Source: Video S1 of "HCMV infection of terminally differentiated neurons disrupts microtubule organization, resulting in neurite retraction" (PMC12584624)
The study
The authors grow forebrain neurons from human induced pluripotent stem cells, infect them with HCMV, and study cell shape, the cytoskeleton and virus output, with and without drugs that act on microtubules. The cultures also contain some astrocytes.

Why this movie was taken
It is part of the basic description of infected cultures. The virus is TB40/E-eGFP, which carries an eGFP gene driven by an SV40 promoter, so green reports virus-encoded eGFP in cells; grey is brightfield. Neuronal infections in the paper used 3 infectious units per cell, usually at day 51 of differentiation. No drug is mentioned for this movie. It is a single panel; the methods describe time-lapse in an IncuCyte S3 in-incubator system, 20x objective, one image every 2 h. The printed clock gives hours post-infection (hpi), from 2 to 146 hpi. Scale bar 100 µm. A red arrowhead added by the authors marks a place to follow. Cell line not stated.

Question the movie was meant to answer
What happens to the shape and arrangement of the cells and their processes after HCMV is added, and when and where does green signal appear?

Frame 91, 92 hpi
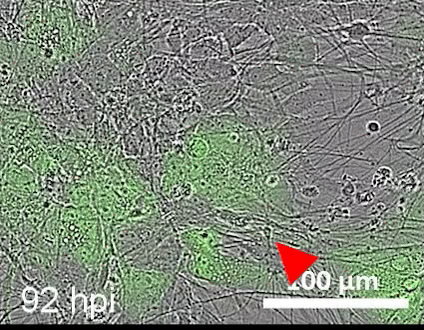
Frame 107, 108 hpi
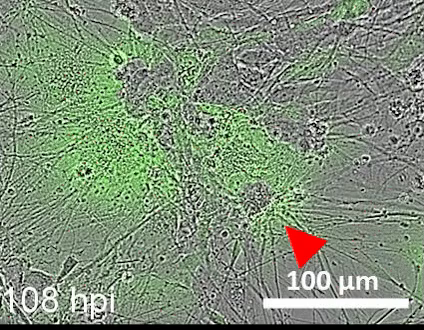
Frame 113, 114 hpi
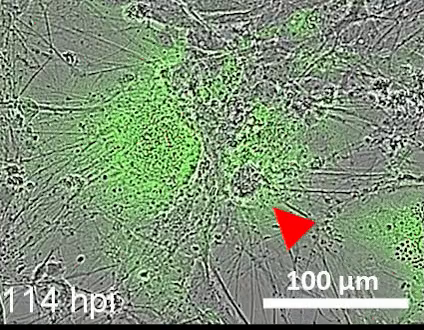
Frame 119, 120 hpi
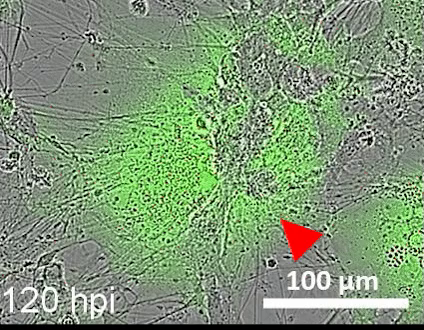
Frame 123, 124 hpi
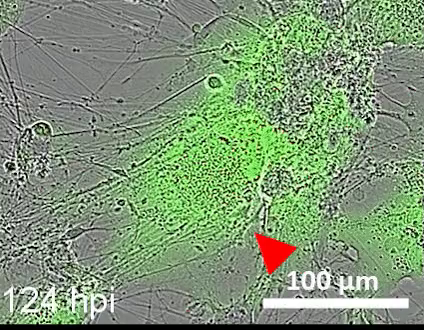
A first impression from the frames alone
A long-lived neurite tract collapses within hours into a starburst centred on an infected territory. Seen: from about 56 to 92 hpi a tract of roughly parallel processes runs past the central region. Between 94 and 100 hpi it becomes straight processes converging on one point at the region's edge, where a compact granular mass gathers. By 104-108 the clump-margin domain also gains a radial fringe, partly eGFP-filled. Inference: infected territories become contractile centres that re-centre the neurites. The change takes about three images after more than 30 h of tract persistence, which suggests a threshold such as fusion, lost adhesion or cytoskeletal reorganisation rather than steady decline. Microtubule asters growing from merged cells are a less likely alternative.

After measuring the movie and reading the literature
Nerve fibres gather into fan at infected mass
In one movie, about four days after cytomegalovirus was added, a strip of nerve-cell fibres beside one infected cell mass gathered within a few hours into a fan of straight fibres while a nearby clump of debris was drawn inward; the cause was not tested.

The causal claim cannot be tested here: there is no mock movie, no cutting of fibres, no drug against contraction and only one image per 2 h. What follows describes one event at one infected mass.

In human neurons infected with cytomegalovirus, a strip of roughly parallel processes ran below a green, virus-expressing mass that the authors call a growing syncytium. At about four days the strip gathered into a compact lump with straight processes fanning out. A score for fibres pointing to a common centre was 0.14-0.23 in 24 of 24 images from 50 to 96 hpi and 0.31-0.43 in 7 of 7 from 98 to 110 hpi, then fell. Synthetic fan and parallel patterns separated well, though the score was designed after seeing the event and an earlier version missed it.

Movement was inward at the start. One debris clump travelled 70 µm toward the mass while three reference objects moved at most 8 px horizontally. An automatic motion map found 49 of 77 nearby points moving inward by more than 10 px between 98 and 100 hpi, against 8 outward. This argues against pure outgrowth.

Several measurements go against a simple contractile centre. A similar inward step came at 90-92 hpi, before any fan. Nearby material moved back outward at 102-106 hpi, and the fan centre shifted left and then right, so part of the motion is the mass moving as a body. The mass's green area did not shrink. Fans scoring 0.42-0.47 occurred elsewhere at 22-34 hpi, where there was little green. The tract was not unchanged for 30 h, and one event cannot show a threshold.

I infer a local gathering of the neurite mat, plausibly under tension with reduced adhesion. Loosely attached processes were noted earlier in infected neurons, and uninfected neurons straighten and cluster under tension. A medium change near 96 hpi is possible; far loose debris barely moved horizontally, which weakens that trigger.

All seven figures of the paper were opened. They show syncytia and neurite loss in fixed cells, and the authors say the way processes retract is little understood. I found no report of the rapid gathering or fan in what I read. What is left as new is the timing and shape of one event of a known kind. Mock movies, minute-scale imaging and fibre cutting would decide its meaning.

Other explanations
Causes overlap, so figures do not sum to 100.
1. Adhesion loss with passive recoil of pre-tensed neurites: about 35%. For: loosely attached processes in infected iPSC neurons (PMC3507916); source paper cites dissociation from matrix. Against: no direct test.
2. Body movement of the whole mass or sheet dragging its surroundings: about 30%. For: the fan centre moves left then right and nearby points reverse. Against: debris still approached the centre by about 22 µm.
3. Ordinary self-clustering in old cultures: about 20%. For: early fans, neurite tension clustering (PMC3904852). Against: fixed mock cultures at 7 dpi keep spread neurites; no mock movie.
4. Medium change or handling near 96 hpi: about 15%. For: change every 3-4 days, every 4 days. Against: far loose debris and a round cell barely moved in x; actual time not given.
5. Astrocyte contraction or debris uptake: about 15%. GFAP cells are present, not marked in the movie.
6. Outgrowth of processes or microtubule asters: about 10%. Against: inward step at 98-100 hpi. Not excluded at 2 h sampling; the later outward motion fits some outgrowth or relaxation.
7. Drift or splice artefact: under 3%.

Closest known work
Nearest: PMC12584624 (source, opened in part): same culture, syncytia and neurite retraction in fixed cells. Left as new: the timing and geometry of one gathering event.
PMC10746155 (same group, opened by passages): same neurons, syncytia, neurite retraction, 2 h IncuCyte eGFP; no fan or rapid gathering in passages read; its movie not seen.
PMC3507916 (opened by passages): loosely attached processes at days 5-7 after HCMV (data not shown); no live gathering.
PMC3904852 (opened by passages): uninfected locust neurons; tension straightens and bundles neurites and pulls cells into clusters, over days.
PMC8537622 (opened by passages): HCMV syncytia known; no neurite gathering found.
PMC13465643 (opened by passages): another virus; syncytia depend on RhoA-ROCK1; not neurons.
PMC2717249 (neurite tension) could not be opened.

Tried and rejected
Full-ring radiality score: missed the event; sector score built afterwards. Single-template tracking: weak and partly contradictory. Debris texture threshold: too few pixels. Phase correlation for global shifts: unreliable. Rejected claims: fan unique to infected masses, unchanged 30 h tract, steady one-way contraction, threshold (one event at 2 h sampling).

